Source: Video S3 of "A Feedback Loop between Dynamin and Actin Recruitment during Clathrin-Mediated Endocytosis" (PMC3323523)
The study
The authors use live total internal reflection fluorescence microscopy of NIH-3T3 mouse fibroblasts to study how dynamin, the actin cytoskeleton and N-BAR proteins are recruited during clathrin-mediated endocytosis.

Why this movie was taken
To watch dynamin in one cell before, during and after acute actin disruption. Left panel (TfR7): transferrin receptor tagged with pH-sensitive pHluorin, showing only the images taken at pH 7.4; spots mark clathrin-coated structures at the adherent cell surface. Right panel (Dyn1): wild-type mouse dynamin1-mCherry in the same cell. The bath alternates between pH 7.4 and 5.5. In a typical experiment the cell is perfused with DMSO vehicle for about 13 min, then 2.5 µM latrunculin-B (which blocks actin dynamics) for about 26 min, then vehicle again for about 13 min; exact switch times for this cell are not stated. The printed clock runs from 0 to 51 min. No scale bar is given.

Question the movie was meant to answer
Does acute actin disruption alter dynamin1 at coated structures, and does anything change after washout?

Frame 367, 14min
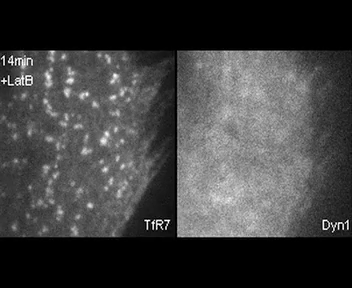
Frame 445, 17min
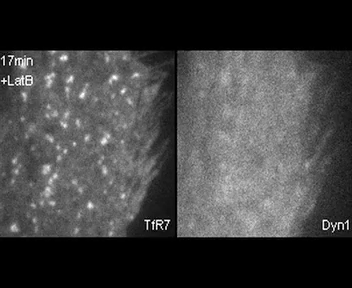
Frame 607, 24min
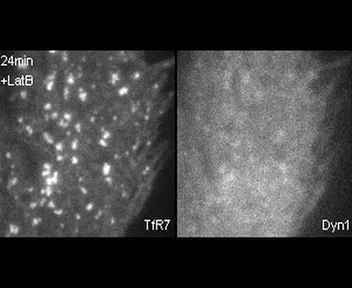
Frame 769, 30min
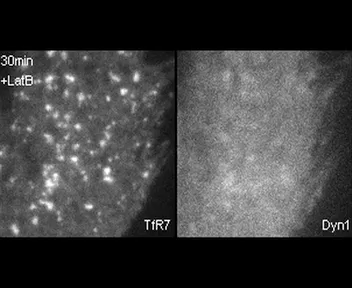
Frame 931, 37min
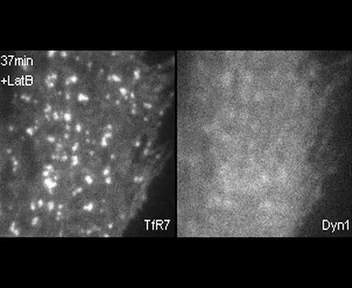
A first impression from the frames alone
Actin loss separates dynamin1's brief bursts from a faint lasting pool on coated structures. Seen and counted in the notes: bursts fall from about 16-20 to 2-5 a minute, strong ones almost vanish, yet a weak steady excess stays over large clusters and the diffuse pool changes little. Established: dynamin typically peaks near scission and binds SH3 partners. Inference: there may be two dynamin states, an early or basal low-occupancy pool that needs no actin dynamics and an assembled neck collar that does; actin may deform or tension the neck so the collar can form. Alternatives are a sum of unsynchronised pits in one patch, or bursts too weak to detect.

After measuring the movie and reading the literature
Dynamin's bright bursts need actin; faint signal stays
In this one cell, a drug that stops actin assembly removes most of the short bright flashes of the membrane-cutting protein dynamin, while a faint dynamin-channel signal stays on the receptor clusters, and the source paper already reports this split.

Coated structures in fibroblasts normally show dynamin in two ways: a dim presence while the structure exists, and a sharp flash just before a vesicle is cut free. The first reader saw the flashes fade under latrunculin-B while the dim signal stayed. In this one cell the pixels agree, with limits.

Strong flashes numbered 88 in 12.2 minutes of vehicle (4 false by image inversion), 48 in 24.6 minutes of drug (18 false) and 39 in 6.2 minutes of washout (6 false); 74 of 88 and 41 of 48 lay on receptor structures against 26% by chance. Synthetic flashes of large size were found as well in drug as in vehicle, so the loss is not poorer sensitivity. Half-size flashes would be missed, and at lenient thresholds the drop is only two- to three-fold. 'Fewer' and 'smaller' cannot be separated here.

The dim signal over persistent receptor structures did not fall: 8.2 in vehicle, 11.5 late in drug, 0.1-0.4 for shifted masks, while fluctuation more than halved. In late drug 92 of 100 structure-windows stood above background. The rise follows receptor brightness.

Is that dim signal dynamin? Partly tested. In a perfusion glitch receptor contrast fell 78% and red 37%, so bleedthrough is not the main source. But endophilin2 and GAK movies carry a similar excess that also rises in drug, so I cannot call it dynamin-specific from the movies. The paper's lifeact control, at or below random in drug, speaks against a general optical effect.

The explanation is the authors' own. Citing this movie, they write that latrunculin-B 'did not perturb the pre-scission "flickering"' but strikingly reduced the burst, and conclude that flickering is actin independent and the burst actin dependent. Fig 6A, from five cells, shows a preserved baseline and a reduced peak; Fig S5 repeats it for T65A; Fig 7 draws actin stabilising dynamin at the neck. PMC5927468 later restates low-level fluctuation followed by a burst.

Untested: a neck collar, actin tension, and two molecular states. Wider necks and absent tubulated pits in drug fit the idea but do not test it. 'Lasting' describes a pool, since dynamin exchanges in about 4 s in undrugged cells, and a sum of weak flickers is equally possible.

Verdict: real, but it is the source paper's central result. New here are only burst counts and a time course from one cell. Interest is low.

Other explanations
1. Bursts continue but are smaller (about 60% as part of the change). For: Fig 6A keeps a reduced mean peak; Table S1 dynamin-cell scission rate falls only 0.027 -> 0.018 and 0.017 per um2 per min with peak still at -2 s; synthetic half-size bursts are missed. Against: none decisive.
2. Lasting pool is a sum of weak unsynchronised flickers (about 50%; overlaps the main reading and is the paper's wording). For: leftover extra variance 1.6-1.9 in drug, fast FRAP. Not resolvable at 7.2 s sampling.
3. Shared membrane height in the evanescent field (about 20% as a material contributor to the lasting excess). For: excess rises in S5 (6.4 -> 9.3) and S6 (4.1 -> 8.1). Against: lifeact at or below random in drug (Fig 5C), GAK amplitude control.
4. Green-to-red bleedthrough as the major source (about 10%; a minor part is likely). For: flat red/green slope; red drops about 37% in the glitch; after the glitch red follows the current green image with coefficient 0.10-0.17, though structures had also moved. Against: glitch size mismatch, and during the darkest frames the current-green coefficient is about -0.03.
5. Bleaching, focus or display scaling as cause of burst loss (below 5%): equal detection of synthetic strong bursts and return after washout.

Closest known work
Nearest: PMC3323523, the source paper (opened, passages). Same movie, same split into actin-independent low-level and actin-dependent burst; it aligns to scission events in 5 cells, whereas I count bursts in 1. Left as new: only the per-minute counts and the time course.
PMC5927468 (opened, passages): states that tagged dynamins are recruited at low, fluctuating levels and then burst before scission; argues for an early scission-independent role of low-level Dyn1. Other cells; no matching actin-loss test in the passages read.
PMC2409078 (opened, passages): dynamin1 versus dynamin2 in PC12 cells; no actin-drug test in the passages read.
PMC6773865 (abstract only): multiple SH3 interactions needed for efficient dynamin recruitment.
Grassart et al. 2014 (PMC4050722) not in the open collection, not read.

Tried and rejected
Bleedthrough as the main source: rejected from the glitch, minor part not excluded. Counting weak bursts: failed, positive and inverted counts alike at low thresholds and synthetic bursts of amplitude 8-12 mostly missed. Dynamin-specific persistence by comparing movies: failed. T65A variance comparison: unusable, negative baseline. Recovery at label removal: not seen until about 42 min. The named 'dense patch', 'close pair' and 'upper clusters' were not traced singly; persistent structures were pooled. One early script crashed after the drug windows and was redone in a check.

